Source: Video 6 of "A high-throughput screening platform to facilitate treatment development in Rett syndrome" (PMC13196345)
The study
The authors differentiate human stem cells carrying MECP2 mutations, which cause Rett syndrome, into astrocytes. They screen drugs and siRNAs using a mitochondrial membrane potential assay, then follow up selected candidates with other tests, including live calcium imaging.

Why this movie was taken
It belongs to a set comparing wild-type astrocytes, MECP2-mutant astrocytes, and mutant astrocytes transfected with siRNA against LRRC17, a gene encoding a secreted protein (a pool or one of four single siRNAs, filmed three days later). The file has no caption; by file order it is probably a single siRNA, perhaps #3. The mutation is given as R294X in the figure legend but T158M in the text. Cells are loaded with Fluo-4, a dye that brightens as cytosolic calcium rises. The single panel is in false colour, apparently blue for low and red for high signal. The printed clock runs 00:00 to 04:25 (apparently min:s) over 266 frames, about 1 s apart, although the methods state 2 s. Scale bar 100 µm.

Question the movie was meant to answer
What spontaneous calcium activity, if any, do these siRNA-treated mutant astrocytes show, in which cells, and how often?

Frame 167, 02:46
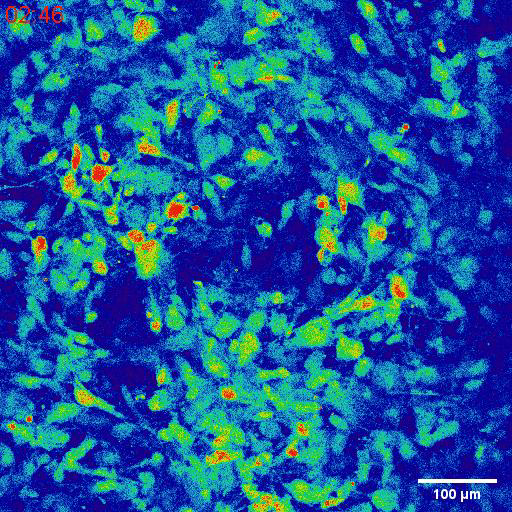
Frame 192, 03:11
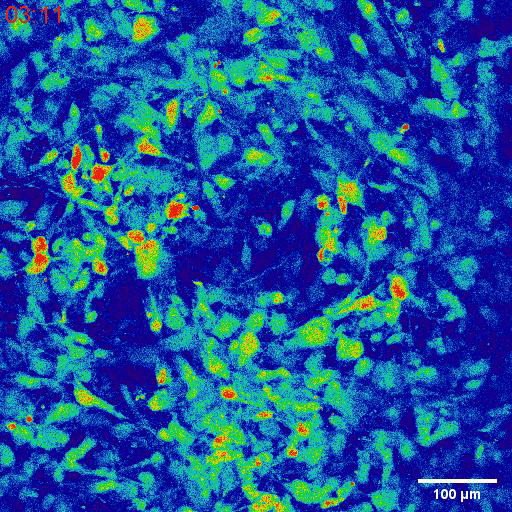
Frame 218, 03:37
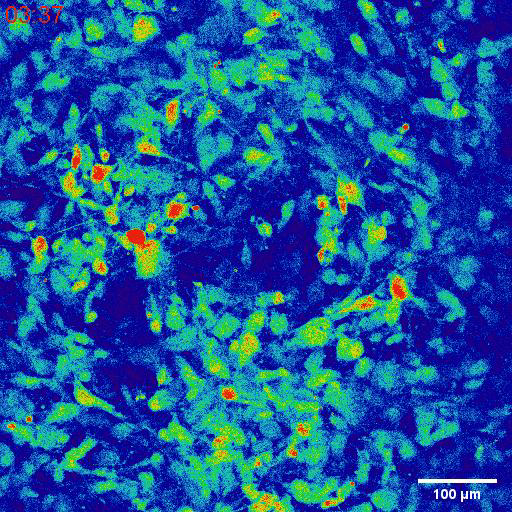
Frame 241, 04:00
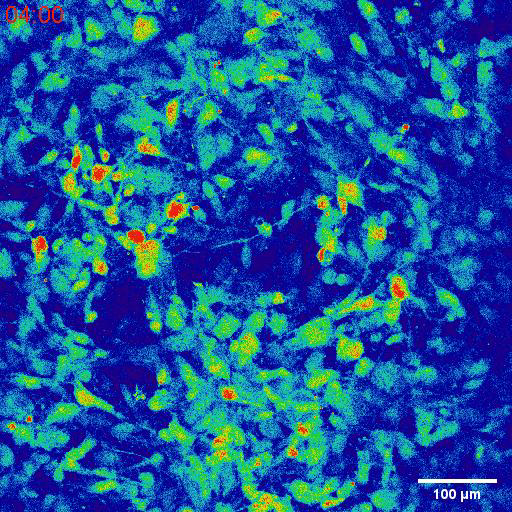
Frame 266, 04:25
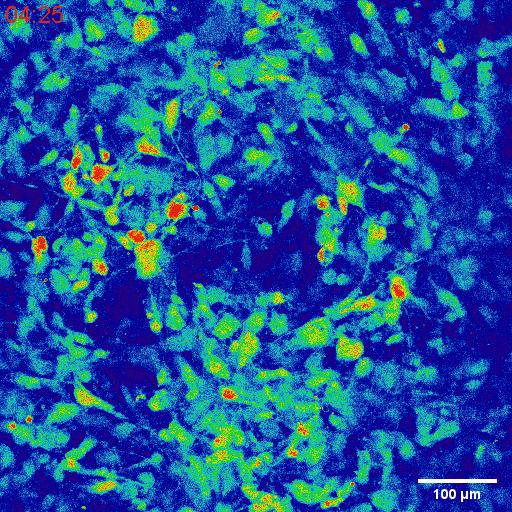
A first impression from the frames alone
Calcium rise starts mid-process and spreads both ways along a fibre bridging the cell-poor gap. Seen: from about 03:45 a process lights up beside the small gap cell and extends toward the left-gap cells over several seconds (about 80 µm by 03:51 in the notes). A little later it also lights on the other side, toward the right-hand cluster. By 03:54 the lit structure spans most of the gap, roughly 200 µm by the scale bar. Established: a neuronal spike would light a process of this length within one frame, whereas regenerative ER release travels at micrometres to tens of micrometres per second. Inference: this is a two-way, internally regenerated calcium wave in an astrocyte process, or in adjoining processes of several cells. Such a fibre could carry signals between clusters that otherwise look uncoupled. The lit line may be several overlapping processes, and a slow neurite signal is not excluded.

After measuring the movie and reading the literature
Slow two-way calcium wave along a bridging fibre
In one event, a slow calcium wave started beside a small cell in the gap between cell clusters and ran outward both ways along a thin fibre at about 12 micrometres per frame, after that small cell had brightened about 12 frames earlier.

The tests that would settle cause (store, IP3-receptor and sodium-channel block, calcium-free medium, cell-type staining, filling the cell) cannot be run on these files. What follows rests on one event.

A thin fibre crosses a cell-poor gap in the culture and lights up near the end of the movie. Half-rise times along it form a V. The earliest measurable point, frame 225.7, lies at the right edge of the small gap cell. Both arms advance at about the same speed, 11.6 and 11.9 µm per frame, with straight-line fits (R2 0.92 each; permutation p 0.0002 and 0.001). That is about 12 µm/s by the printed clock, or 6 µm/s at the stated 2 s interval. The field does not drift or lose focus, and the flanks stay nearly flat.

Two parts of the first reading change. The right side is first or level, not later. And a bare mid-process start is not shown: the small cell's body brightens at frame 214, about 12 frames before the wave, and its right neck rises weakly at 216-221. The simplest account is a cell that launches a wave down two processes. But the soma cannot be timed at frame 226 and shows no clear second rise, so a separate fibre passing over it remains possible. The far left end probably belongs to another fibre that flashed near frame 183; the dependable length is about 140 µm.

Three other lines in the gap flash (frames 181, 188, 210). Two may spread from their centre, over only about one frame; the third is near-simultaneous. Across six movies, an automatic search of 702 events passed 24 as outward-spreading, 1 as inward and 51 as one-way. It missed the target event, and can favour bright starting points. It found outward profiles in Videos 1, 2 and 3, not in 5 or 7; by eye only one event, in Video 1, is a convincing long two-way wave. Videos 1-2 are the untreated pair, so the phenomenon is not confined to LRRC17 knockdown; no comparison of rates is possible.

Store release is inferred from speed alone, and astrocyte identity from a culture-wide GFAP criterion.

The paper reports amplitude and frequency; Figure 8 shows cell-sized regions and bar graphs, no propagation. The laboratory's earlier paper quantifies process transients. The nearest opened result, human interlaminar astrocytes, already shows calcium moving along long processes. What is left is one cleanly measured two-way example starting beside a previously raised soma: real, but a known kind of event. No response in either cluster was demonstrated.

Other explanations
(a) True mid-fibre start in a separate process passing over the small cell, whose earlier rise is coincidental: 22%. For: earliest timed point (138-153 µm) lies just outside the soma; lines at f181/f188 light away from any soma. Against: soma and right neck rise beforehand. (b) Slow neurite or progenitor signal: 14%. For: thin straight fibre; NT2 neurons show activity along processes; no staining. Against: a single spike would light the line within a frame, but a slow neurite wave is not excluded. (c) Relay through adjoining cells (small cell, elongated right neighbour, left process): 8%. For: the line passes along that neighbour. Against: equal speeds, no delay step. (d) Focus, drift or display artefact: <1%. Pure diffusion is unlikely given near-constant speed over about 80 µm, but the index is non-linear and no diffusion model was fitted.

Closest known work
Nearest: PMC12250119 (opened by keyword): human interlaminar astrocytes in chimeric mice show calcium propagating along long processes (ATP-evoked in slice; imaged in vivo); mostly evoked, different setting, no two-way or soma-first statement found. PMC5902163 (opened by keyword; same laboratory): Fluo-4 transients in soma and processes quantified separately in WT and R294X astrocytes; no direction, speed or start point in the passages read. PMC9856934 (opened): cites intercellular astrocyte waves at 15-27 µm/s. PMC3342170 (opened): human NT2 astrocyte intercellular wave at 5.6 µm/s after touch, and neuronal activity along processes. PMC11649242 (opened): in mouse, arborization before soma, the opposite order. PMC8706707 (abstract only): spontaneous radial glia calcium. From memory, untested: two-way waves from fixed sites in glial processes, 1990s. Left as new: only the particulars of this one event (start beside a previously raised soma, equal speed both ways) in this culture.

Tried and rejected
Focus or stage shift at 03:45 (rejected). Left side first (rejected). Debris: specks near the small cell at f208-213 fade separately and the soma brightens as a whole at f214; contact triggering by debris is not excluded. Relay from the left cell (f202) through the upper fibre (f211) to the small cell (f214): suggestive order, but the fibre's onset is near-simultaneous and it passes beside the cell, so not claimed. Detector as evidence of generality: of 702 segmented events 24 passed as diverging, 1 as converging, and 51 as one-way linear, so one-way is commoner; the target event itself failed (V-fit R2 0.63, path crosses the soma); the main-movie hit at f200 is centred on a bright soma; half-rise timing may favour divergence from bright spots. Genotype or siRNA effect on counts: not testable with one field per movie and very different fibre visibility.

